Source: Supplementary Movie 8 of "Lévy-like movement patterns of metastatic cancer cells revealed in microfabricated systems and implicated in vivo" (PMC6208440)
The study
The authors track how cancer cell lines of low and high metastatic potential move, on narrow adhesive lines in culture and in live tumours, and analyse the statistics of their paths.

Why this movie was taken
It is part of the live-tumour work, which compares B16-F0 (called non-metastatic) with B16-F10 (called metastatic) mouse melanoma cells. This movie shows B16-F10 cells in the dermis of a live mouse, 7 days after implantation, imaged by multiphoton microscopy through a dorsal skin-fold chamber. Top panel: tumour cell nuclei (Histone-2B/mCherry, shown green), collagen fibres (second-harmonic signal, blue), blood vessels (injected 70 kDa dextran/AlexaFluor 750, red). Bottom panel: tracks of individual cells, same field; what the track colours mean is not stated. Zones 1-5 are marked below, zone 1 near the tumour border and higher numbers further out. The printed clock runs 00:00 to 02:40 h over 33 frames, about 5 min apart. The printed scale bar is 100 µm; the text gives zones as 150 µm wide, which does not match the bar, so distances are uncertain.

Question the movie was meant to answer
How do individual B16-F10 cells move in the dermis, and does their movement depend on distance from the tumour?

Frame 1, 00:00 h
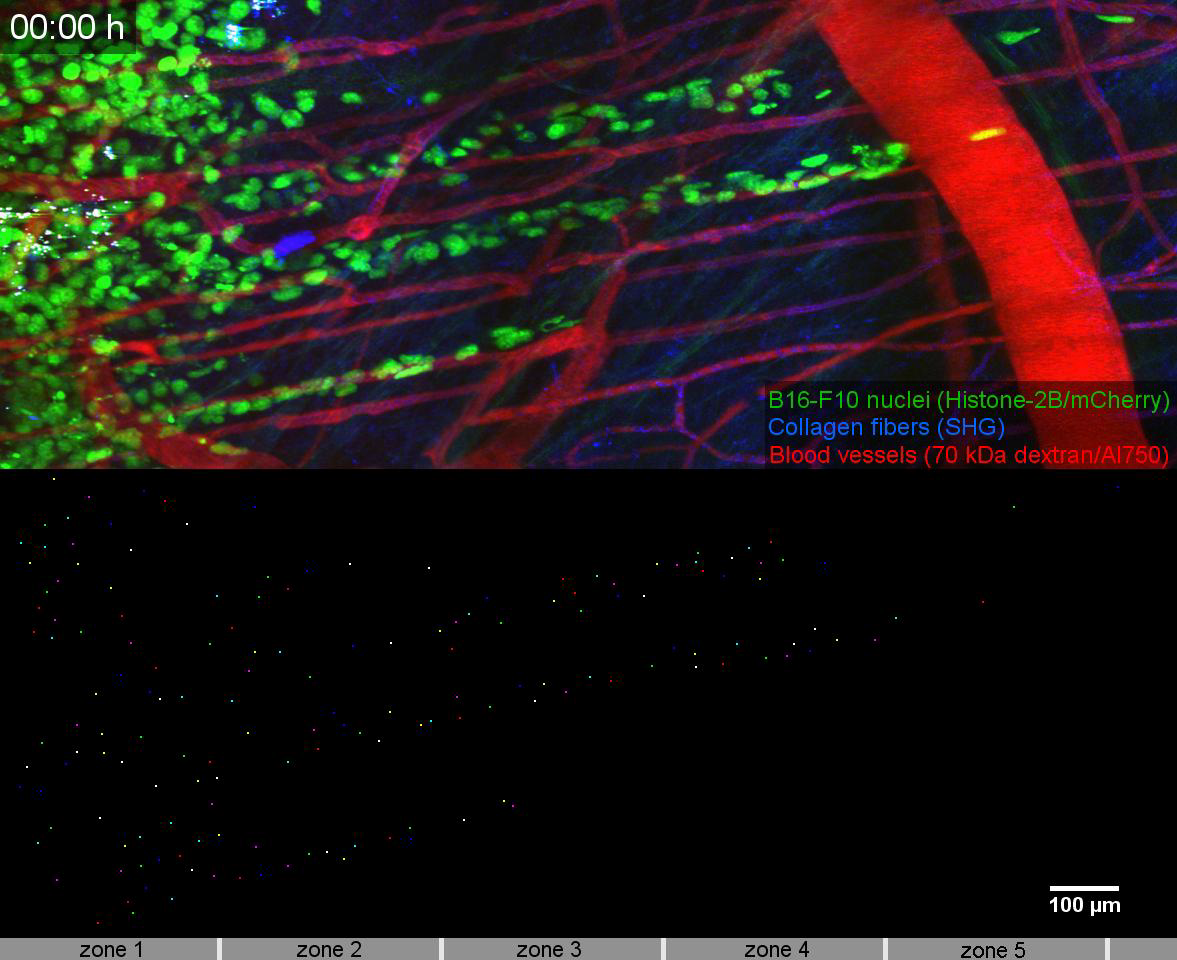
B16-F10 melanoma cells have already spread from the tumour into the dermis by day 7, so the movie starts with invasion under way. The Histone-2B/mCherry nuclei are packed in zone 1, then thin into about three narrow files through zones 2-4, running alongside long, nearly parallel, dextran-filled microvessels. A few isolated nuclei lie near or beyond the large vessel in zone 5; one overlaps its lumen, but this view cannot tell whether it is inside, above or below.

Such cells normally move by actin-driven protrusion, adhesion and actomyosin contraction, pulling or squeezing the nucleus through gaps in the matrix. In other intravital melanoma work, cells follow ready-made tissue planes beside vessels, nerves and muscle fibres, where resistance is low. The files suggest the same here, and the regular parallel capillaries probably reflect nearby muscle fibres, which are unlabelled. Many nuclei in the files are elongated along their axis, consistent with confinement or directed migration, whereas those in the mass are rounder. Only nuclei are labelled, so cell contacts and protrusions are hidden.

The tracks are still single points, so speed and direction are unknown. The experiment asks whether cells in the sparse outer files move faster or more persistently than those crowded near the tumour.

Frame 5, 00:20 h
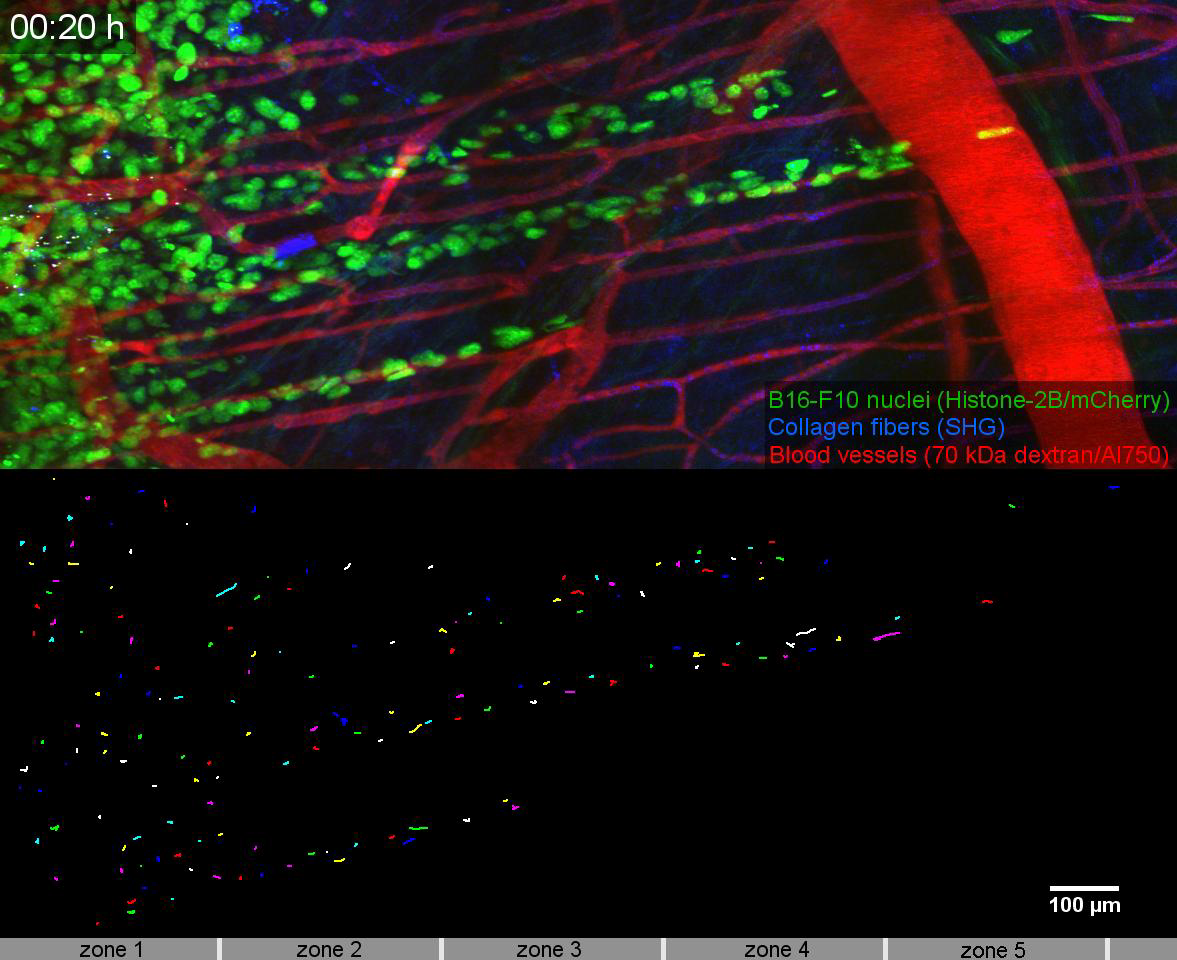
The B16-F10 cells now show very uneven motility: in 20 minutes most nuclei shift by a fraction of their own length, while a few travel a nuclear length or more. In the files these faster steps run along the file axis but in both directions. One cell at the outer end of the middle file advances toward the large vessel at roughly 1–2 µm/min, given the uncertain scale, while another slightly behind it moves back toward the tumour. Such opposed steps cannot be tissue drift, and they suggest that the channel constrains the path without fixing its polarity. Short tracks in the crowded mass point in varied directions, probably limited by neighbours. A fast outward step also occurs at the zone 1–2 border, so distance alone does not set speed.

The nucleus overlapping the large vessel moves only slightly, so it is not flowing freely in blood, though an adherent cell inside remains possible. One zone 2 vessel segment brightens with dextran in the last frame only, perhaps from altered flow.

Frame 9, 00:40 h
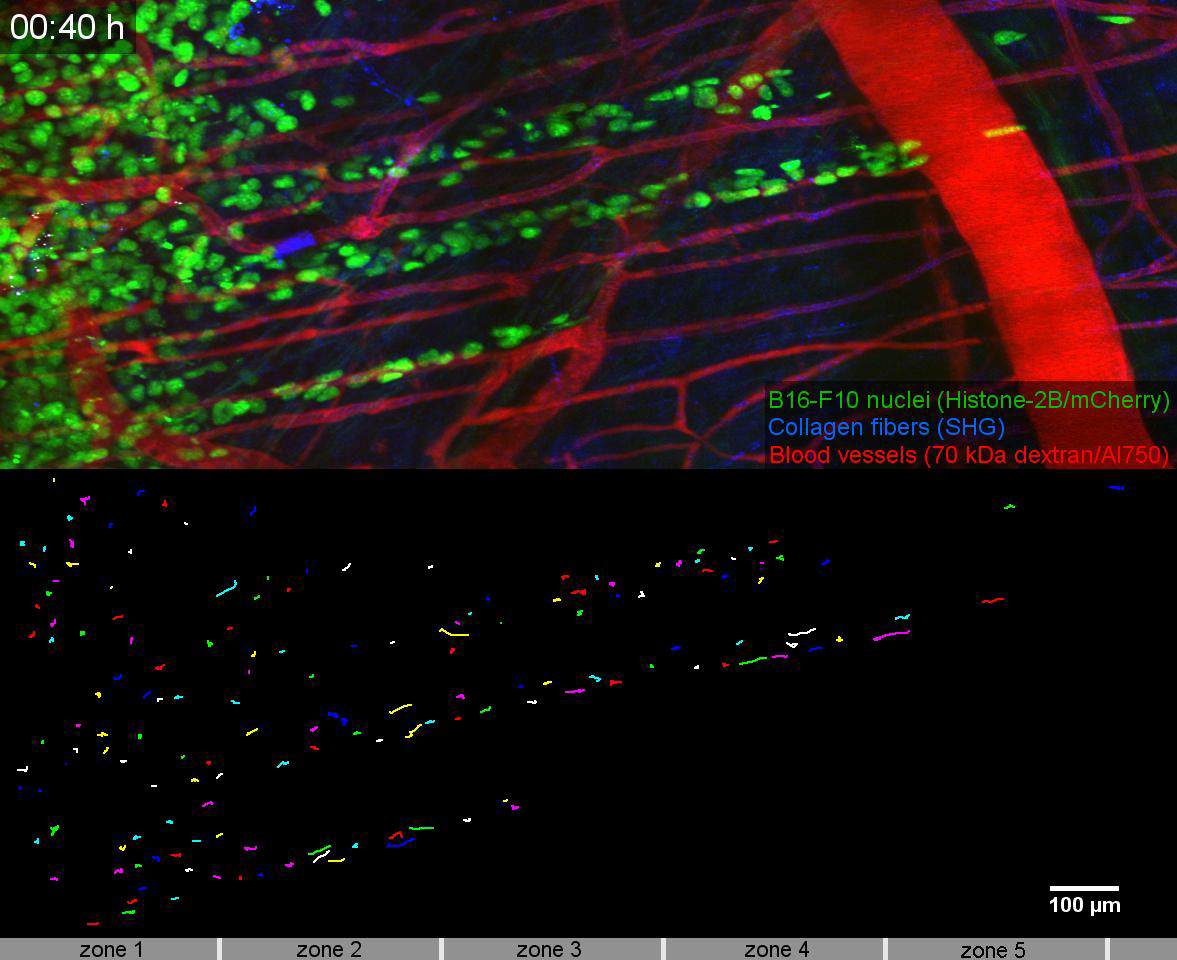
The B16-F10 cells are migrating intermittently, with pauses and bursts passing from cell to cell. The fast step at the zone 1–2 border has stalled, and the middle-file cell near the large vessel has slowed to less than half its earlier pace. Meanwhile, previously quiet cells have started moving: one at the zone 2–3 border of the upper file and one in zone 2 of the middle file run outward, while one in zone 4 heads back toward the tumour. In the lower file, close neighbours move in opposite directions, so these files are not simply led outward by a tip cell. Switching between adhesive or contractile states, or waiting for space to open, could explain the bursts; nuclei alone cannot tell.

The nucleus overlapping the large vessel advances obliquely across it, away from the tumour, and looks thinner. This probably fits crawling on or around the wall better than transport by blood. The earlier zone 2 dextran brightening lasted only one frame, so it shows no sustained flow change.

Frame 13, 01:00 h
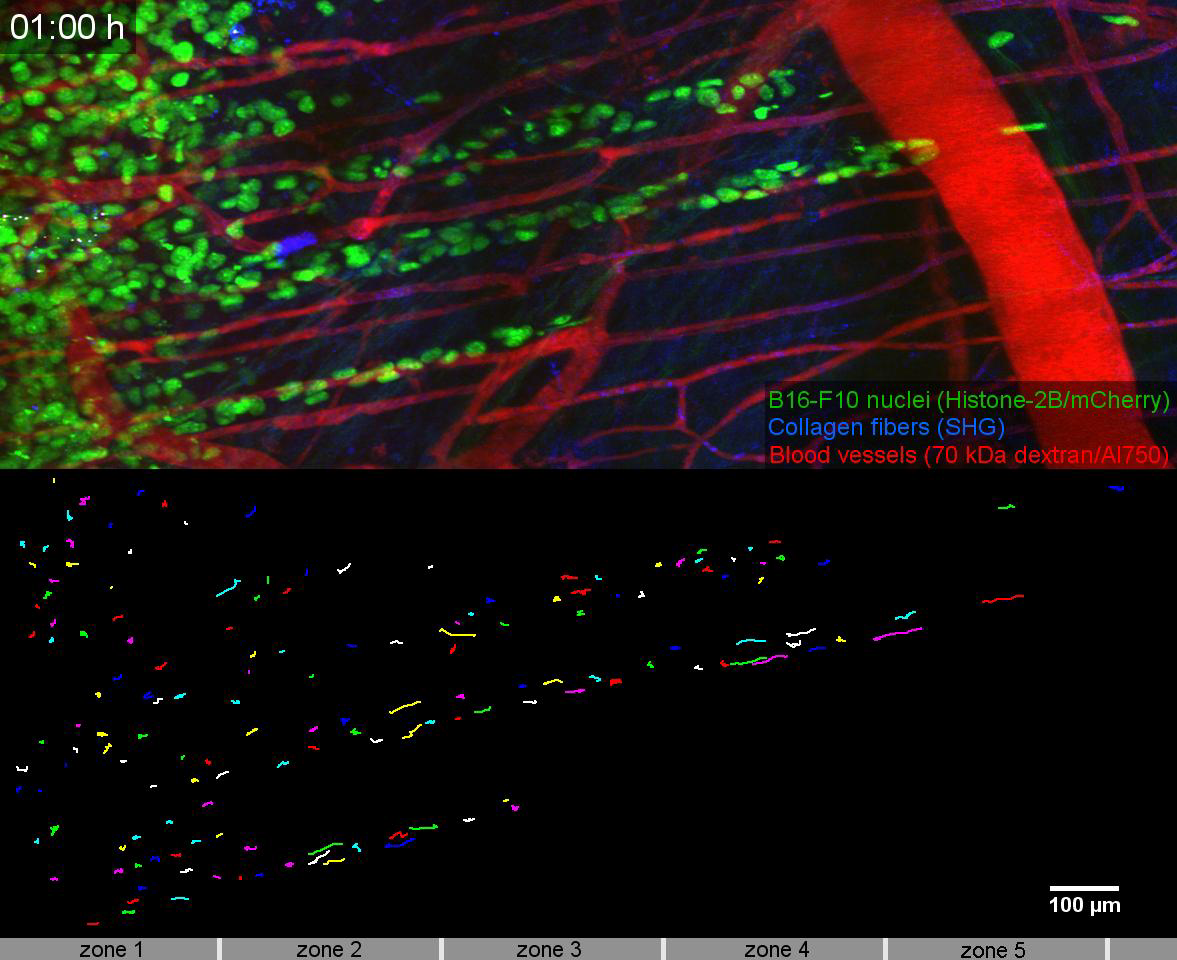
The B16-F10 cells now continue past the large vessel as if it were no barrier to their path. The isolated nucleus overlapping it has moved about 0.7–1.5 µm/min outward to its far margin, where part of it no longer overlaps the dextran. As it reaches the margin it lengthens by about one sixth while staying just as thin, so it is probably being drawn through a narrow passage. Its path cuts across the vessel rather than along it, which weakens the idea of an adherent cell inside and favours one squeezing through a tissue plane over or under the wall. Two leading nuclei of the middle file now lie close together over the near margin, so they may be taking the same route.

In zone 4 of that file, one cell bursts outward while two close neighbours move back toward the tumour, so cells probably slip past one another, with no shared polarity. Beyond the vessel, another isolated nucleus has crept slightly tumourward, so distance does not enforce outward movement. Zone 1 tracks barely lengthen, consistent with crowding, while the quick cell at the zone 2–3 border slows, again showing intermittent motility.

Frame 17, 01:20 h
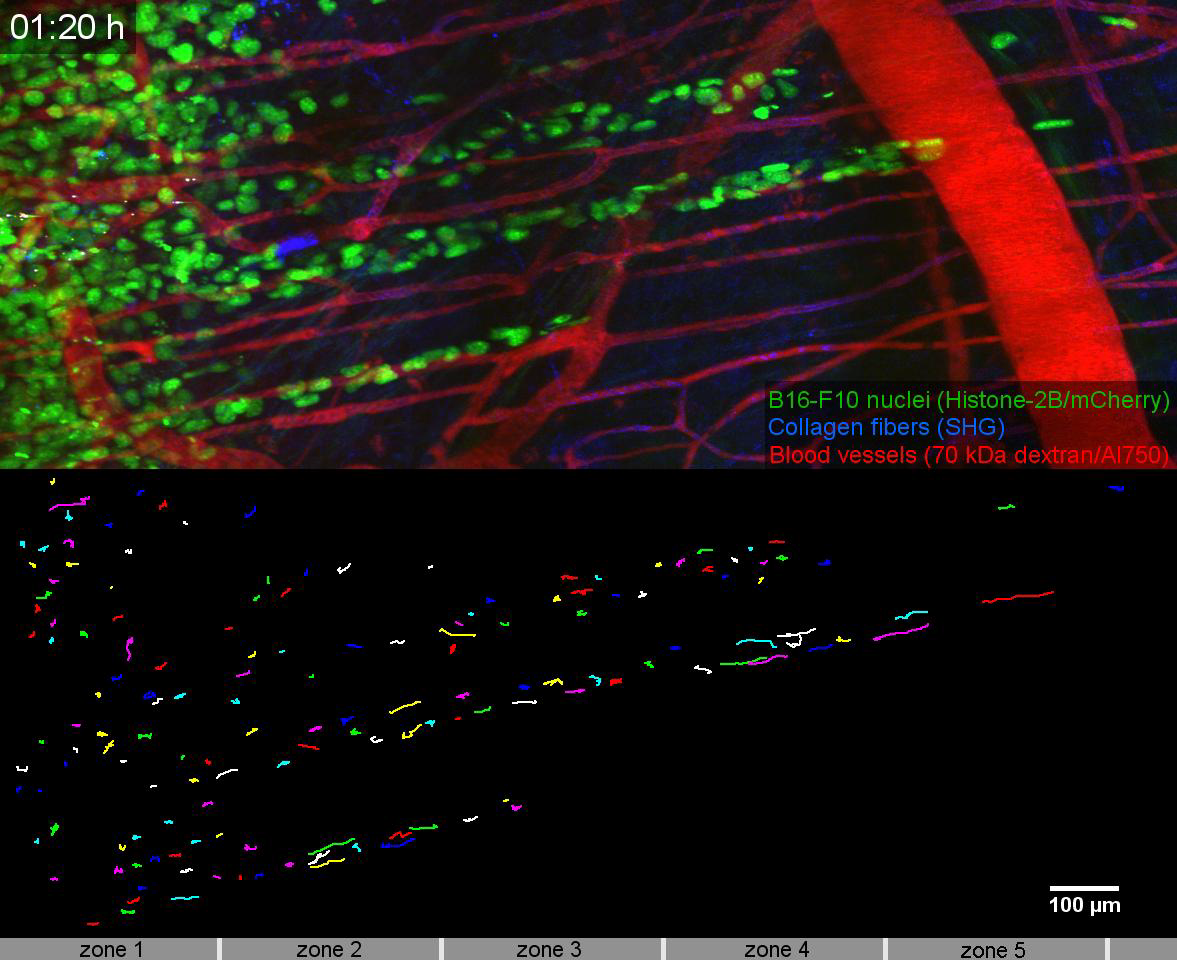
The leading B16-F10 cell has cleared the large vessel and kept going. Its nucleus no longer overlaps the dextran and now lies in the dermis beyond, having travelled about 1–2 µm/min outward on almost the same line. Stretched at 01:00, it is about a fifth shorter again by 01:20, as expected of a nucleus released from a tight passage. This recovery and the nearly straight path strengthen the case for a continuous tissue plane over or under the vessel. The two leading cells of the middle file follow more slowly, at roughly 0.2–0.9 µm/min, depending on cell and scale. Their nuclei lie against each other, a bright thin one beside a dimmer, broader one, and their front has passed about 30% of the vessel's width. They are creeping rather than blocked.

Behind them, the fast outward and tumourward tracks in zone 4 have mostly stalled while neighbours extend theirs; in the lower file, cells again move in both directions. Even in crowded zone 1, one track runs well back into the mass, mostly within the first ten minutes. It lies under the printed clock, where the nuclei are too dim to tell a burst from mislinked neighbours.

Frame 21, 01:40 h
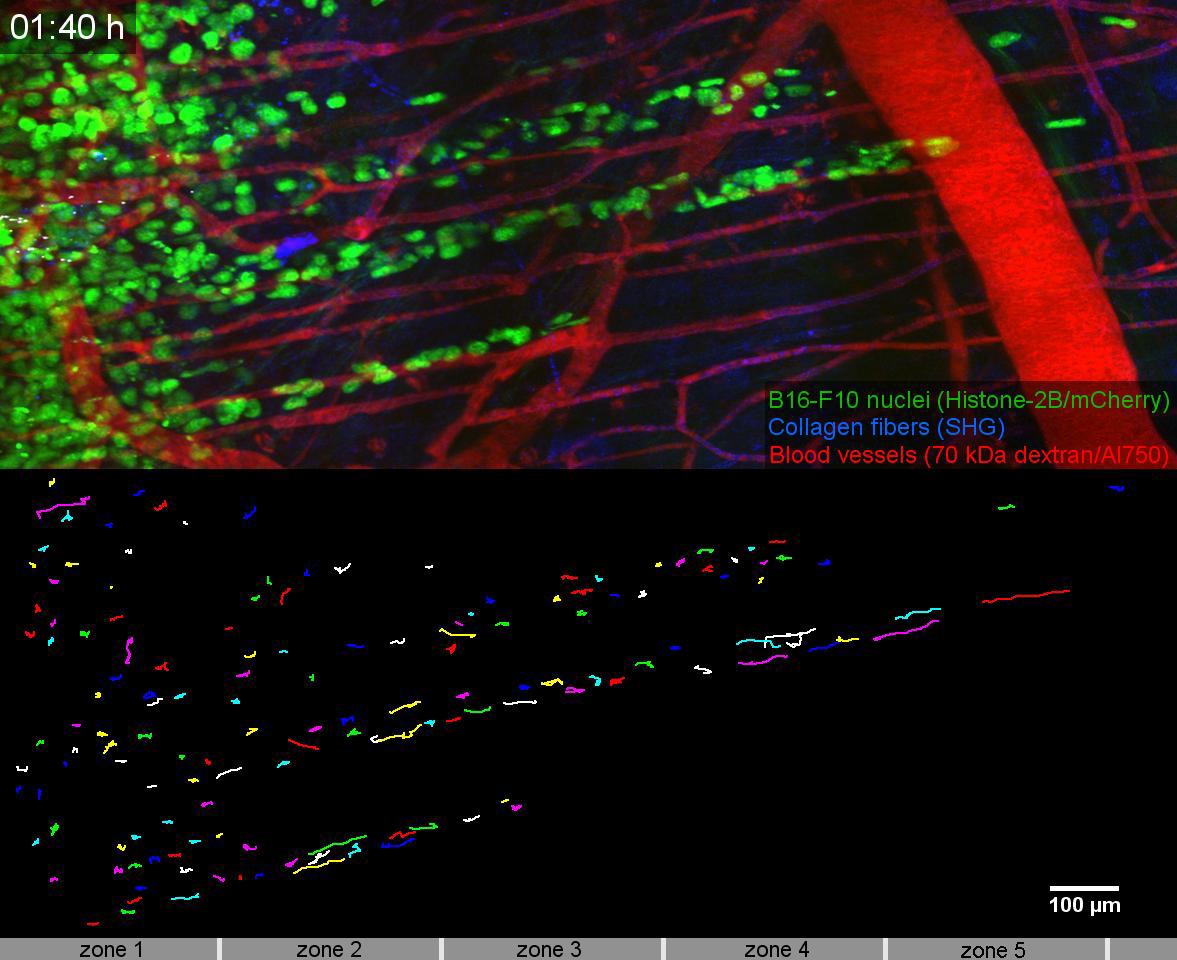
The leading B16-F10 cells of the middle file keep creeping over or under the large vessel, so it slows their route without closing it. Their tracks lengthen outward at about 0.3–0.9 µm/min, and the front of the two adjoining nuclei reaches about a third of the way across. The pair may share the plane used by the cell ahead. That pioneer continues straight but at roughly half its earlier pace.

Behind them, several cells in zones 2–4 of this file creep back toward the tumour while the vessels stay put, so tissue drift cannot explain it. The longest reverse step, in zone 2, ends beside another tracked nucleus and could be a linking error. The lower file stays bidirectional.

Between the vessels, rounded bodies are steadily gaining dextran at fixed places, and they have become more numerous over the last 20 minutes. In mouse skin, perivascular macrophages take up circulating dextran within hours (PMC4961461), so these are probably macrophages, though no marker identifies them here.

In zone 1, the inward-running track lengthens further by 01:30 and then turns, but its nucleus cannot be checked under the clock. A strip of zone 1 nuclei brightens in the last frame only, more likely an imaging change than a reporter change.

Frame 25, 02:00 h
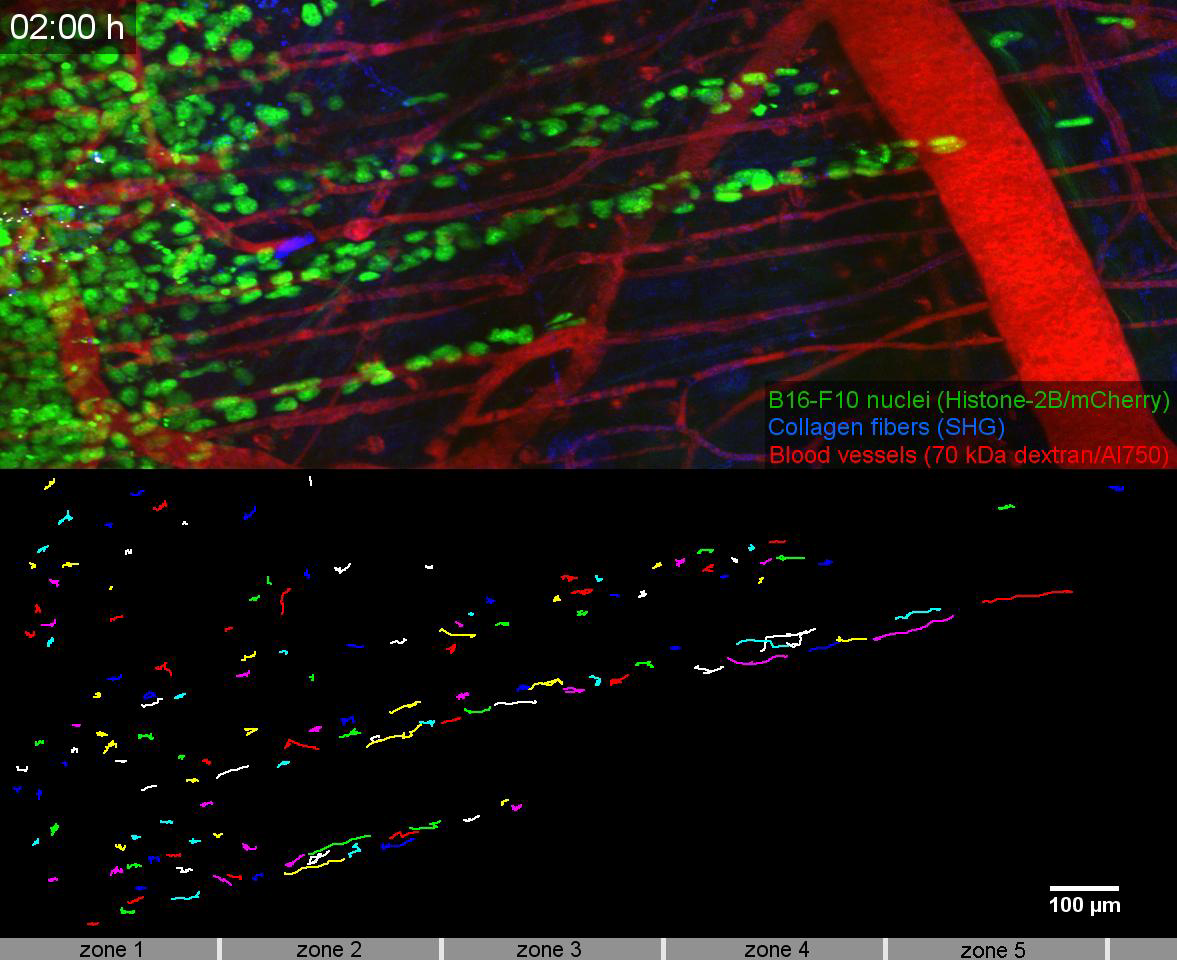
The B16-F10 cells exchange pace around the large vessel: the pioneer beyond it nearly stalls, while the nuclei behind keep creeping over or under the wall. One leader gains about 0.5–1 µm/min outward, mostly before 01:55, then pauses; its companion's track does not lengthen. The front of their adjoining nuclei has reached nearly half the vessel's width, consistent with slow squeezing along the pioneer's route.

Just behind them, near the zone 4–5 border, one nucleus becomes speckled and then gathers its Histone-2B into a narrow, bright, curved bar by 01:55–02:00. This fits chromosomes condensing and lining up for mitosis, so cells at the invading front probably also divide.

Bursts continue elsewhere. One upper-file cell in zone 4 runs outward, mainly by 01:50, while cells in zones 3–4 of the middle file and zone 2 of the lower file creep back toward the tumour. The files still guide cells along an axis without giving them a common direction.

Blood in the large vessel changes from smooth to grainy, with dark, red-cell-sized specks. Red cells cast dark shadows in labelled plasma, and their apparent size depends on how fast they move relative to the scan (PMC6610068), so flow here has probably slowed. The dextran-rich bodies in the tissue continue to multiply.

The long inward track in zone 1 ends right after 01:40; the remaining tracks there barely grow, as crowding would predict.

